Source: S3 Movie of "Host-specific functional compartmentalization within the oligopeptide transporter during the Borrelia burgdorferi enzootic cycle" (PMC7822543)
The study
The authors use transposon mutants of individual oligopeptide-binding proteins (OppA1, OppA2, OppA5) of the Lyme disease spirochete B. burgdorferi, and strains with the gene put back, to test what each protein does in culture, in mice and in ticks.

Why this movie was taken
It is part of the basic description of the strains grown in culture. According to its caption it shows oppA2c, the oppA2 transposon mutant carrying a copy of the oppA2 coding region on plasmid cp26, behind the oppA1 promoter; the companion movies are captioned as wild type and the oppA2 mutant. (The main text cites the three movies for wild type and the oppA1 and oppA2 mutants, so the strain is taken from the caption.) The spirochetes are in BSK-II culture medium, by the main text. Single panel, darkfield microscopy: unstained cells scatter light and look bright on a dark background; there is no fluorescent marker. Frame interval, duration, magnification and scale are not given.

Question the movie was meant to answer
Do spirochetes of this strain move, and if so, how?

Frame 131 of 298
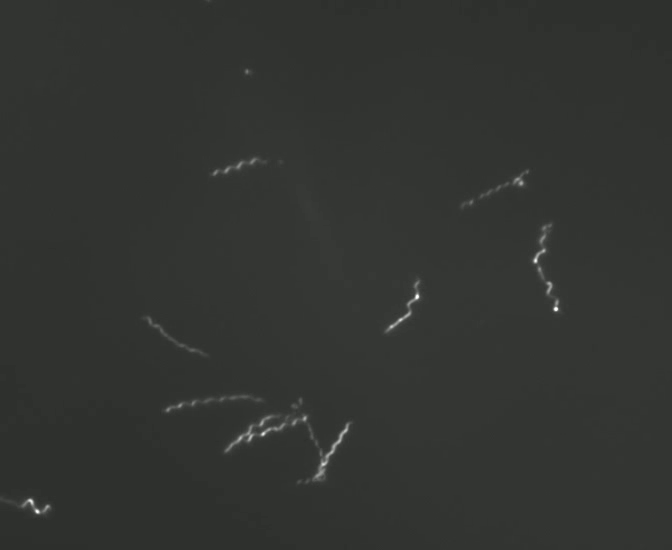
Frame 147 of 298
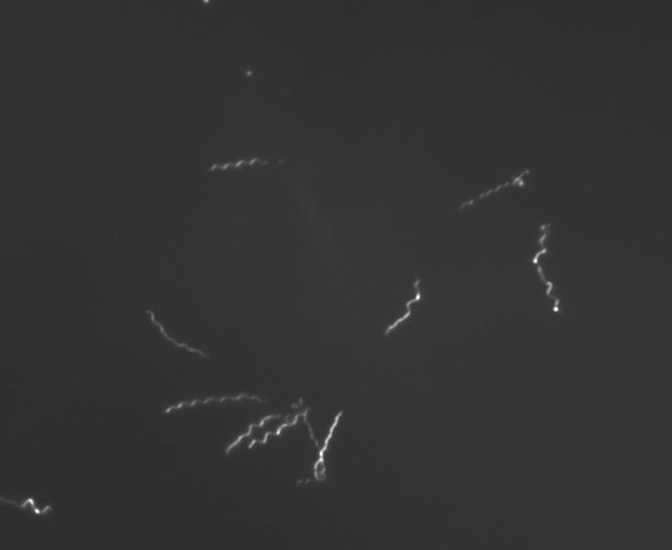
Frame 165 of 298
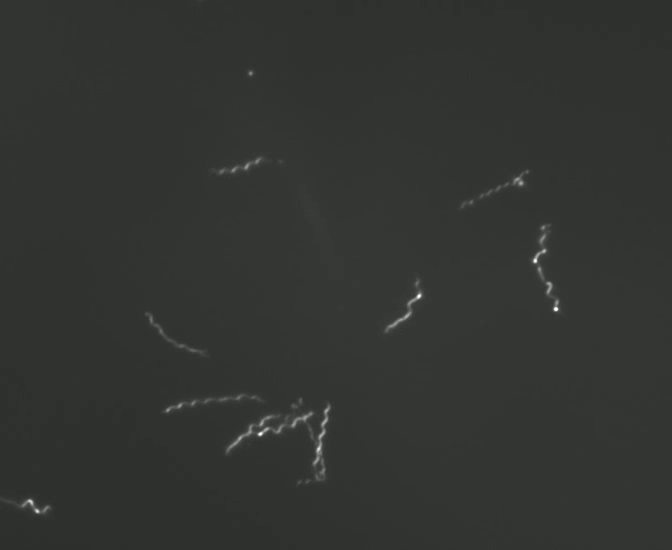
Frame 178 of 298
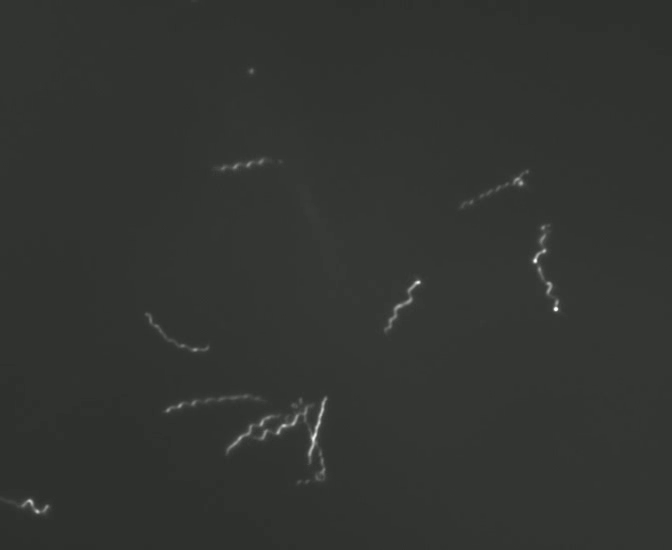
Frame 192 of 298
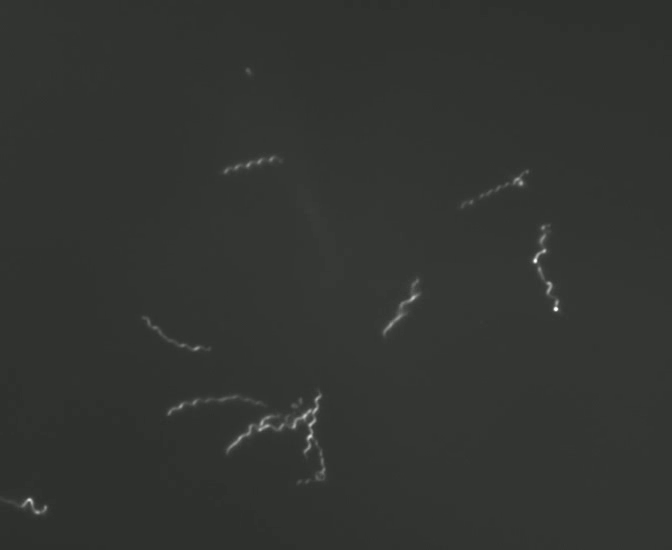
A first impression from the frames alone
The lower paired cell may thread slowly through the tangle along its own axis, against the earlier drift. Seen: the tip beyond the crossing is first level with the sharply bent cell (about frames 119-136), then pokes past it (about 153-165), and is far beyond it by 281-298. Over the same period the opposite, folding end shifts the same way by a similar amount, roughly one to two undulations, so the end-to-end span stays about constant. Inference: if both ends belong to one cell, as their coordinated motion suggests, the cell is translating and not just swinging a tip. It goes opposite to the drifting particle and to the lowest cell's sideways slip, so flow does not easily explain it. The notes treat the tip only as swinging and name the uppermost cell as the only good case of thrust. This would be a second, slower and longer advance, made by a flexing cell pushing through neighbours. It could matter for how spirochetes move through crowded or fibrous surroundings, where a neighbour gives something to push against.

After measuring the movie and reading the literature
Lyme bacterium slides lengthwise past its stuck neighbours
In a culture film, one Lyme disease bacterium lying in a tangle slid about half its own length past unmoving neighbours, its tail side shortening by as much as its head side grew, while the bends in its middle stayed in the same places.

Two limits come first. This is one cell in one movie, and no mark on its body could be followed, so sliding is read from its two ends. It repeats clearly in 0 of 2 companion movies, of which wild type offers no comparable tangle.

The tangle holds two cells that stay put, a sharply bent one and the upper member of a pair, and one live cell, the lower member, that beats across them. Split at a bend that keeps its place, the tail side of this cell shrinks from 40 to 6 pixels between frames 121 and 295 while the tip side grows from 33 to 60. When the hand-read tips are shaken by up to 3 pixels the two rates stay equal and opposite, -0.16 and +0.15 pixels per frame, and total length has no trend, although single frames go back and forth and the correlation can fall to -0.60. Light lost from the tail region appears beyond the crossing, and in frames 150-158 the strand is unbroken. The cell has shifted by about half its length, two undulations. The tip's earlier step, frames 61-73, is unfolding.

The particle and the lowest cell move left, this cell right; the fastest sliding precedes contact with the lowest cell. Flow after frame 157 is not measured, since the particle has gone. The cell lies nearly still at frames 70-108, and sliding follows renewed beating; yet beating at frames 1-42 brought none. Self-propulsion is therefore likely, about 70%, but inferred.

The detail that may be new is the bends. In the middle of the sliding cell they stand still: net shift 0.05 cycles over 186 frames, with no hidden jumps, where bends carried with the body would have shifted two cycles. In the freer uppermost cell crests stream along the body, roughly six cycles. This counts against ordinary travelling-wave thrust in the sliding strand, and my weak rearward phase lag does not rescue it. It would fit a body threading along a fixed curved path. It would equally fit a cell stuck at its middle whose ends unfold, which I put at about 12%. Whether neighbours or the glass hold the path is untested.

The paper says only that motility is normal; S1 Fig, Fig 1 and Fig 4 show no motion. Lengthwise sliding of this species past a fixed contact is published on platelets. The gelatin study closest in subject could not be opened. I file this as one clean example of a known kind of movement, with a measured but unexplained detail.

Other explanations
1) Two cells, far tip belonging to another (about 6%). Against: strand unbroken at f150-158, equal exchange of length. For: overlap at the crossing hides the joint in many frames. 2) Middle stuck, tail leaving and head entering focus or unfolding (about 12%). For: mid bends do not move; unfolding did occur before f121. Against: two opposite changes of about 30 px would have to cancel, slope of the total -0.006 px/frame. Deciding test, a mark followed through the middle, could not be run on unlabelled cells. 3) Passive motion, flow or drift (about 6%). Against: fixed neighbours, and particle and lowest cell moving left. For: no flow tracer after f157. 4) Dragged by the lowest cell (about 3%). Against: fastest before contact; that cell moves left. 5) Compression artefact (about 1%): frame difference rises every 12 frames and lies close to the roughly 11-frame beat, which holds only about a quarter of the power, so the beat period is not relied on; it cannot move a tip by half a cell.

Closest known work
Nearest opened: PMC2237901. B. burgdorferi tethered to a platelet slides lengthwise back and forth across it, mean crossing 0.55 s, with stops and reversals; it cites backward-propagating flat waves and the idea that surfaces give something to push against. Same: lengthwise sliding past a fixed contact, with pauses. Left as new: slow one-way sliding among other spirochetes, and bends that keep their place meanwhile. PMC7921401 (opened in passages): adhesin binding to matrix raises motility; refers to 'wriggling' and 'lunging' of Harman 2012. PMC5318424 (opened in passages): review, mixed motility in 3% gelatin. Harman 2012, PMC3286914: could not be opened, so the closest gel study is unchecked. PMC7419657 (abstract only): Leptospira crawling on surfaces.

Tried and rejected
Automatic tip tracking: right tip confused by the lowest cell at f170-225 and by the bent cell before f61; left end confused by the upper cell before about f150; trend only. Bright-blob position is biased by its window; replaced by pattern phase. Phase fits of a check chose unstable periods (9.6 to 15.9 frames), and the part right of the crossing was contaminated; not used as proof of thrust. My earlier statement that the folding side was measured as constant during the pause is withdrawn: no frame inside f70-108 was traced; it rests on f61, f121 and the viewed frames. The comparison of f74 with f106 gave a difference of 5.0 and a 0.5 px shift, equal to the lowest-cell box, so the pause is 'nearly still', with dimming, not frozen.

